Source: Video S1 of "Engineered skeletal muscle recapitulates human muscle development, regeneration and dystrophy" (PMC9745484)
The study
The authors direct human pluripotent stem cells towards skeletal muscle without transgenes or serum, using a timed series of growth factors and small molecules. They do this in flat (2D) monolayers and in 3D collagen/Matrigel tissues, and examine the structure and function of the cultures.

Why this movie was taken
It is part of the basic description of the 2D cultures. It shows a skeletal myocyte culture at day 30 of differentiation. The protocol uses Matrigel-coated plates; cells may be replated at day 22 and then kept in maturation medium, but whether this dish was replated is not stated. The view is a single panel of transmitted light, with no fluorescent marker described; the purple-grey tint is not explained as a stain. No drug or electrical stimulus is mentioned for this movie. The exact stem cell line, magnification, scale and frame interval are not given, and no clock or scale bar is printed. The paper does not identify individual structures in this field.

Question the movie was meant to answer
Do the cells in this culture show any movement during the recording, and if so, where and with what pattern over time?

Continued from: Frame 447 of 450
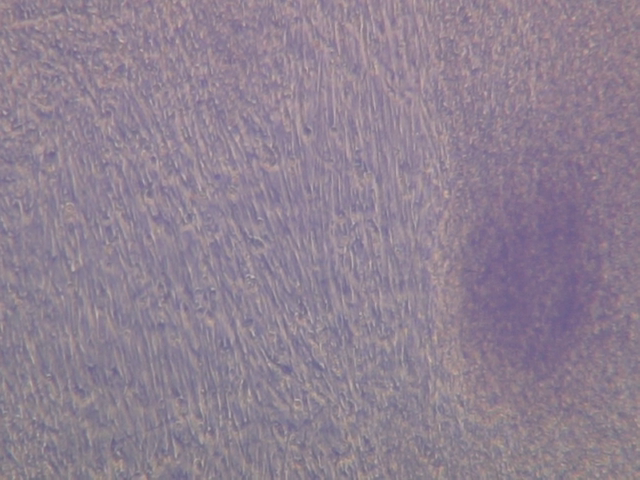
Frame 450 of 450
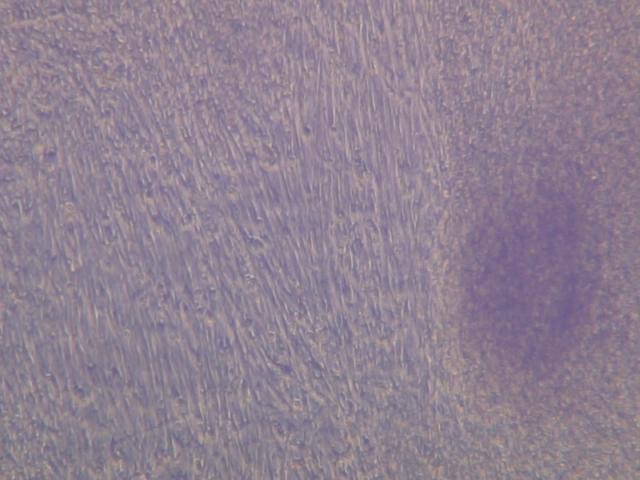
The aligned sheet ends the recording without contracting. Through the last three frames the whole field shifts a little further as one piece, while the rounded cells, the dark elongated cell and the border of the aggregate keep their spacing, so this is still movement of the dish or camera. No myotube here pulls or relaxes at a visible scale.

The movie leaves two complete contractions of the same sheet, beginning about 290 frames apart, nearly equal in size and shape, each with a quick pull and a slower release. Between them the sheet is quiet in every frame, apart from the slow tail of the first relaxation. With no stimulus mentioned, they are best read as spontaneous contractions of a group of mechanically linked myotubes. One interval cannot show a rhythm. A calcium reporter would show which cells fire and whether excitation passes between them, and blocking myosin would test that cross-bridges make the pull.

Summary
At day 30, long cells are packed along a shared axis beside a probable multilayered aggregate. In skeletal muscle, calcium released from the sarcoplasmic reticulum lets myosin pull on actin, and SERCA uptake ends the pull. Neither calcium nor fusion is visible here.

The sheet rests until about frame 96, then contracts: cells in its central and lower parts are drawn along the fibre axis, away from the lower edge. The pull peaks at about frames 107–108 and is half released by frame 120. Four fifths is released by about frame 134, and a slow tail follows. After a long quiet period an almost identical contraction starts at frame 386, peaks at about frames 395–397 and is half released by about frame 410.

The deformation is uneven. The near border of the aggregate follows the sheet, its core barely moves, and the tissue beyond it moves the opposite way. A moving dish or a focus change would not do this. From about frame 432 the whole field does shift as one piece; that is movement of the dish or camera, not a third contraction.

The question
The movie answers this. The cells move in two complete cycles of contraction and relaxation, beginning about 290 frames apart, with no stimulus mentioned. Most of the field is displaced, by up to about one per cent of its height, most strongly in the central and lower sheet and along the near side of the aggregate. Between the events every frame is quiet except for the tail of the first relaxation, although twitches confined to single cells could be hidden. The two events match closely in size, direction and order of spread. One interval cannot establish a rhythm, and without a frame interval no rate can be given.

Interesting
Relaxation has two phases: a return to half in about 12–13 frames, then a tail that lasts far longer. The first part could reflect calcium uptake by immature SERCA; the tail looks more like viscoelastic recovery of cells and matrix. I am confident in the time course and unsure of its causes. Calcium imaging with motion tracking, with and without partial SERCA inhibition, would separate them.

The pull starts in the sheet and reaches the far side of the aggregate about three or four frames later, in the same order both times. Force may spread slowly through soft tissue, excitation may pass between cells, or a source outside the field may reach the regions in turn. I am confident in the order and have low confidence in the mechanism. A calcium reporter over a wider field would show whether calcium rises late on the far side. Blocking neuromuscular transmission would test for a neuronal trigger.

The tissue turns around the aggregate: near border one way, far side the other, core almost still. The aggregate may be a firm hub fixed at its centre and sheared by the sheet, or cells on its far side may pull on their own. I am confident in the motion and unsure of its source or of what the aggregate contains. Staining for myosin heavy chain, PAX7 and non-muscle markers, and cutting the junction between sheet and aggregate during imaging, would help distinguish these.

